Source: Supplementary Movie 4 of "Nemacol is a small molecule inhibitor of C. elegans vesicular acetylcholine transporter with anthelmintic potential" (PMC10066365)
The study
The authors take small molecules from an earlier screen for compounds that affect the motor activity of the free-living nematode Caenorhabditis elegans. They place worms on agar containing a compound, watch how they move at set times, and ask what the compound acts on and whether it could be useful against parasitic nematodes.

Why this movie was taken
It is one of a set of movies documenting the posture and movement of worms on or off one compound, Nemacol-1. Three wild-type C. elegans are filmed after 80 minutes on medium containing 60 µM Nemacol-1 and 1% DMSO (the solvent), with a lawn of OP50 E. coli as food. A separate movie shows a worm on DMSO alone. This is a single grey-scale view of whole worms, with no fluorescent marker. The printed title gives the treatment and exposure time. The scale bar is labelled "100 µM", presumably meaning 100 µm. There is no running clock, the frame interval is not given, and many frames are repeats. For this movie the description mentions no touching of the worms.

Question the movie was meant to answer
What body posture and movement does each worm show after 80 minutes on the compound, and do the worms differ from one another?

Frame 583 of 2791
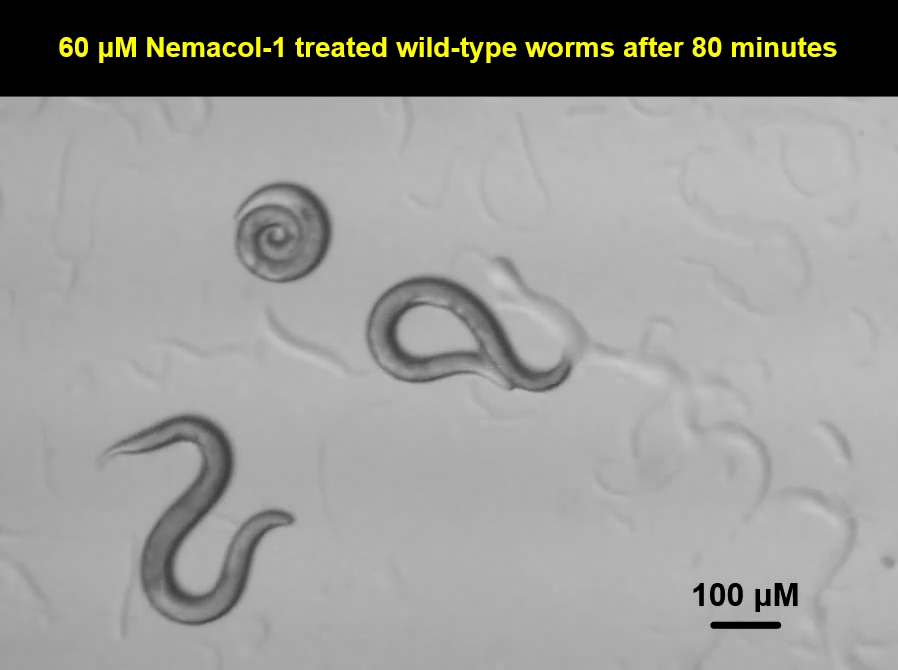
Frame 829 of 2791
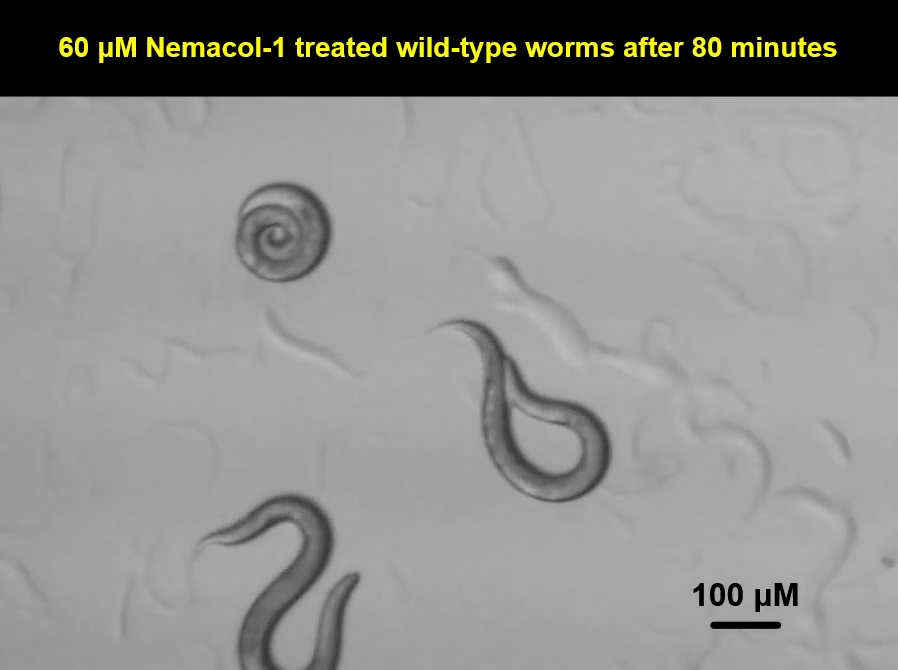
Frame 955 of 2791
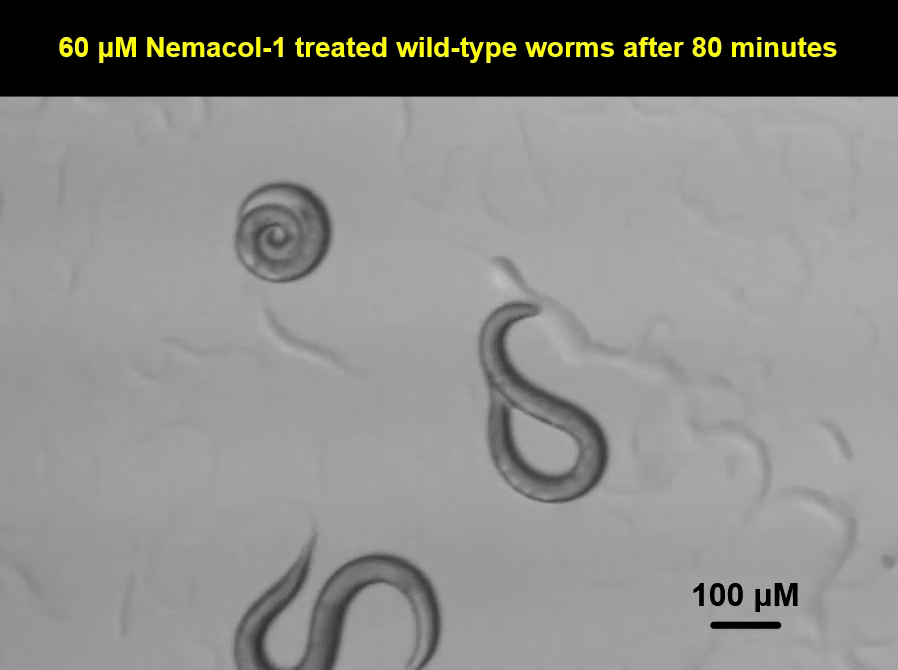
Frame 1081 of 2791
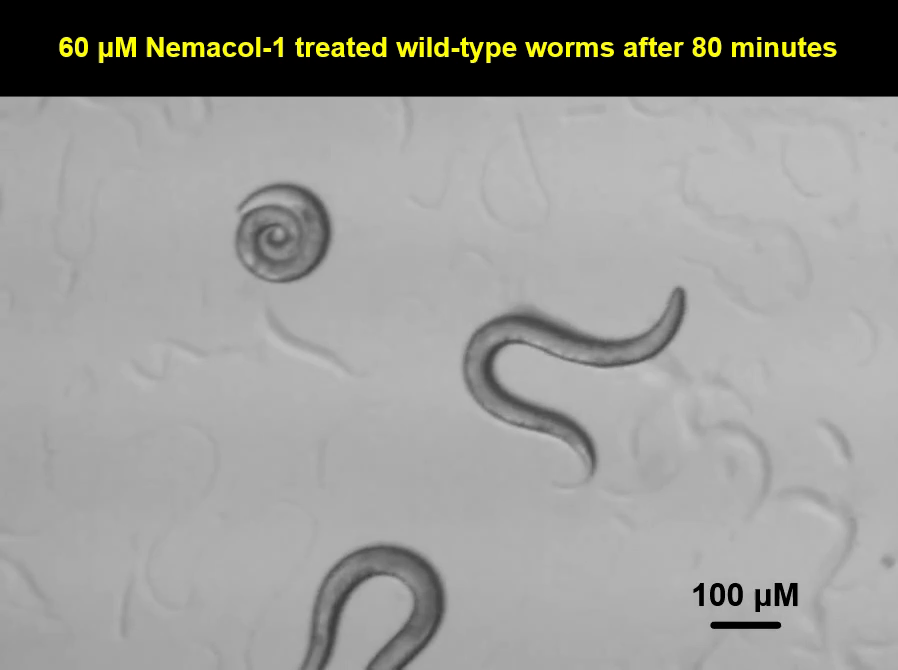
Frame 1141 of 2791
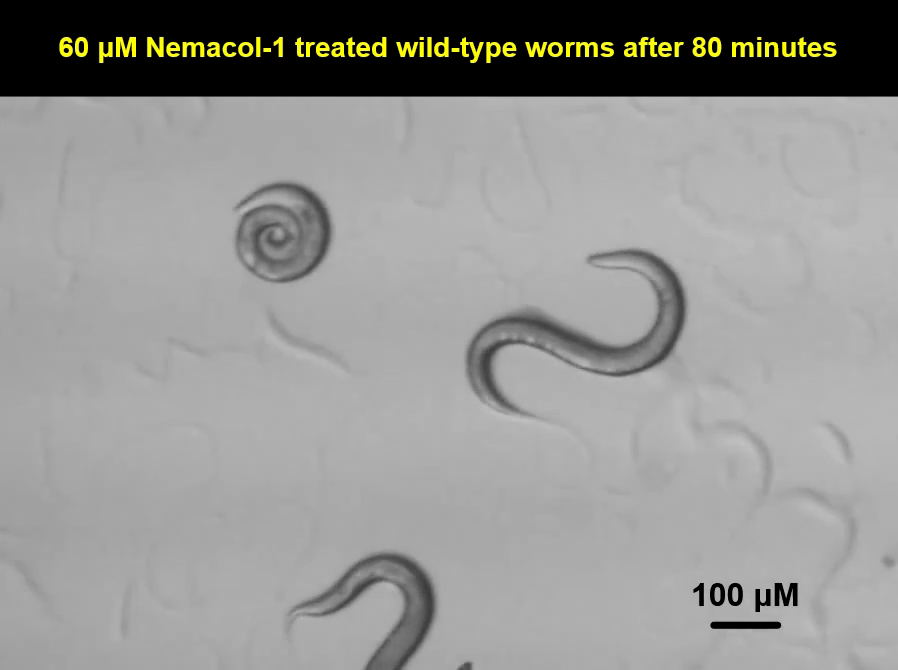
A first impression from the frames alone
The middle worm repeats almost the same sequence of looped postures in nearly the same place. Seen: the postures at 319, 398, 478, 557, 583 and 637 (ring, hook to the other side, head past the tail, new curl, closed ring, head out past the tail) are closely matched at 1671, 1750, 1830, 1885, 1910 and 2035. Shape, orientation and position agree within roughly a body width or two. The runs then part: the next bend stays shallow at 716 but deepens and closes at 2137-2197. Lawn marks and the neighbours differ, so this is not repeated footage. Inference: late bend reversal may trap the animal in a stereotyped posture cycle that returns it to its starting place, or old grooves may guide the body. The branch shows that one head switch decides whether the cycle continues. The notes describe each loop but not this recurrence.

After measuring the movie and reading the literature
Looping worm's repeat fits its ordinary bending rhythm
One drug-treated worm passes through similar looped shapes twice near the same spot, most simply because it is crawling with very deep bends and small forward steps; the loops recur on successive bends, and the return to the same spot happened only once.

What could not be tested comes first: whether drug-treated worms return to the same place more often than DMSO worms needs many animals, and fresh versus grooved agar cannot be compared here. The claim rests on one worm and one return.

The resemblance is visible. Frames 321, 396, 476, 586 and 636 look like 1671, 1751, 1831, 1911 and 2036, and the worm's centre lies within 13-39 pixels, about 0.4-1.2 body widths. It is not repeated footage.

The match is moderate. Body-centred similarity of the six pairs lies between the 75th and 97th percentiles. Their mean, 0.826, equals the 90th percentile of random looped pairs, 0.827; so they are closer than typical loops, but not exceptional. Sliding the ordered template through the movie, 98.5% of placements score worse, and only two distant placements equal it in both posture and place. That last number goes against calling the event commonplace.

The simplest explanation is the body wave. The worm passes through the loop series a third time, 1971-2456, and time-warped comparison ranks first-with-third and consecutive passes above the reported pair, though farther apart in place. Rings alternate sides because each head swing overtakes the body. These are consecutive deep bends of a crawling animal.

The one DMSO worm also recurs in posture, about every 220 frames with similarity 0.92, so posture recurrence does not need the drug. It advances about 0.40 body lengths per cycle against about 0.16 for the drug worm (magnification and playback are not calibrated). Small steps leave similar shapes near one another. Against this reading, the drug worm's rhythm is irregular: passes last 275-415 frames, whole-movie periodicity is weak, Movie 5 has no secondary peak, and Movie 3 only a faint one.

The cycle did not bring the animal back. All three passes carried it 67-70 pixels in a similar direction; it regained the spot by a detour between about 640 and 1570, with a full coil. Strict groove following is unlikely, since second-run outlines lie beside the first; loose guidance is open. The head-switch idea rests on one divergence.

The paper's movie notes already say this animal shows exaggerated body bends, and a reviewer raised "loopy" animals. Figures 1-3 show scored categories and stills; the recurrence is not described in what was read. The nearest opened paper explains coiled sequences as the continuing body wave plus a head-curvature pulse; recurring motifs are also known. That low acetylcholine release deepens the bends is inferred.

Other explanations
1. Drug-created posture cycle that returns the worm to its starting place: about 6%. For: similar order of deep alternating loops; posture plus place match is uncommon. Against: 3 of 3 passes drift 67-70 px in a similar direction instead of closing; the return came by a long excursion (640-1570) and the worm finally left after about 2500. The needed test, drug versus DMSO rates of return over many worms, cannot be run here.
2. Old grooves guide the body: about 10%. For: marks are visible, place agrees. Against: overlaid outlines of runs 1 and 2 lie up to about a body width apart and diverge in the lower leg; aligned centroids differ by 9-45 px. This speaks against strict following only; groove position was not traced and the fresh-agar test cannot be run.
3. Spliced or repeated footage: about 1%. Against; marks and neighbours differ.
4. One head switch decides the branch: untested, 1 divergence. Posture already differed beforehand (557/1885 similarity 0.73).

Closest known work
Nearest: PMC5030097 (opened), Broekmans et al. 2016: coiled sequences in C. elegans are a superposition of the periodic body wave and a head-curvature pulse; the wave progresses through the turn. Same: self-crossing shapes explained with a continuing wave. Differs: untreated worms, single omega and delta turns, no serial loops under drug.
PMC4707863 (opened), Szigeti et al. 2015: posture sequences of unequal duration recur as motifs. Differs: no drug, no return to place.
PMC3391229 (not opened; abstract): body shapes and trails as piecewise harmonic curvature.
PMC6150489 (not opened; abstract): loopy locomotion from RHO-1 activation in cholinergic motor neurons; hyperactive rather than reduced output.
PMC10066365 (source, passages opened).
Left as new: only a single-worm description of three drifting loop passes under Nemacol-1, which is minor.

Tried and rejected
Raw silhouette overlap: too sensitive to small offsets of a thin body; replaced by blurred silhouettes. Rotation-invariant match: nearly everything matches (null median 0.76), uninformative. First skeleton lengths were inflated; replaced by geodesic lengths. Movie 5: no secondary peak, long coiled holds dominate. Movie 3: faint rise at 300 frames, slow rise near 1000. A check ran out of memory and a check gave no output; both were redone. Lower-left worm not measured (cut by the frame edge); upper-left coiler not measured.

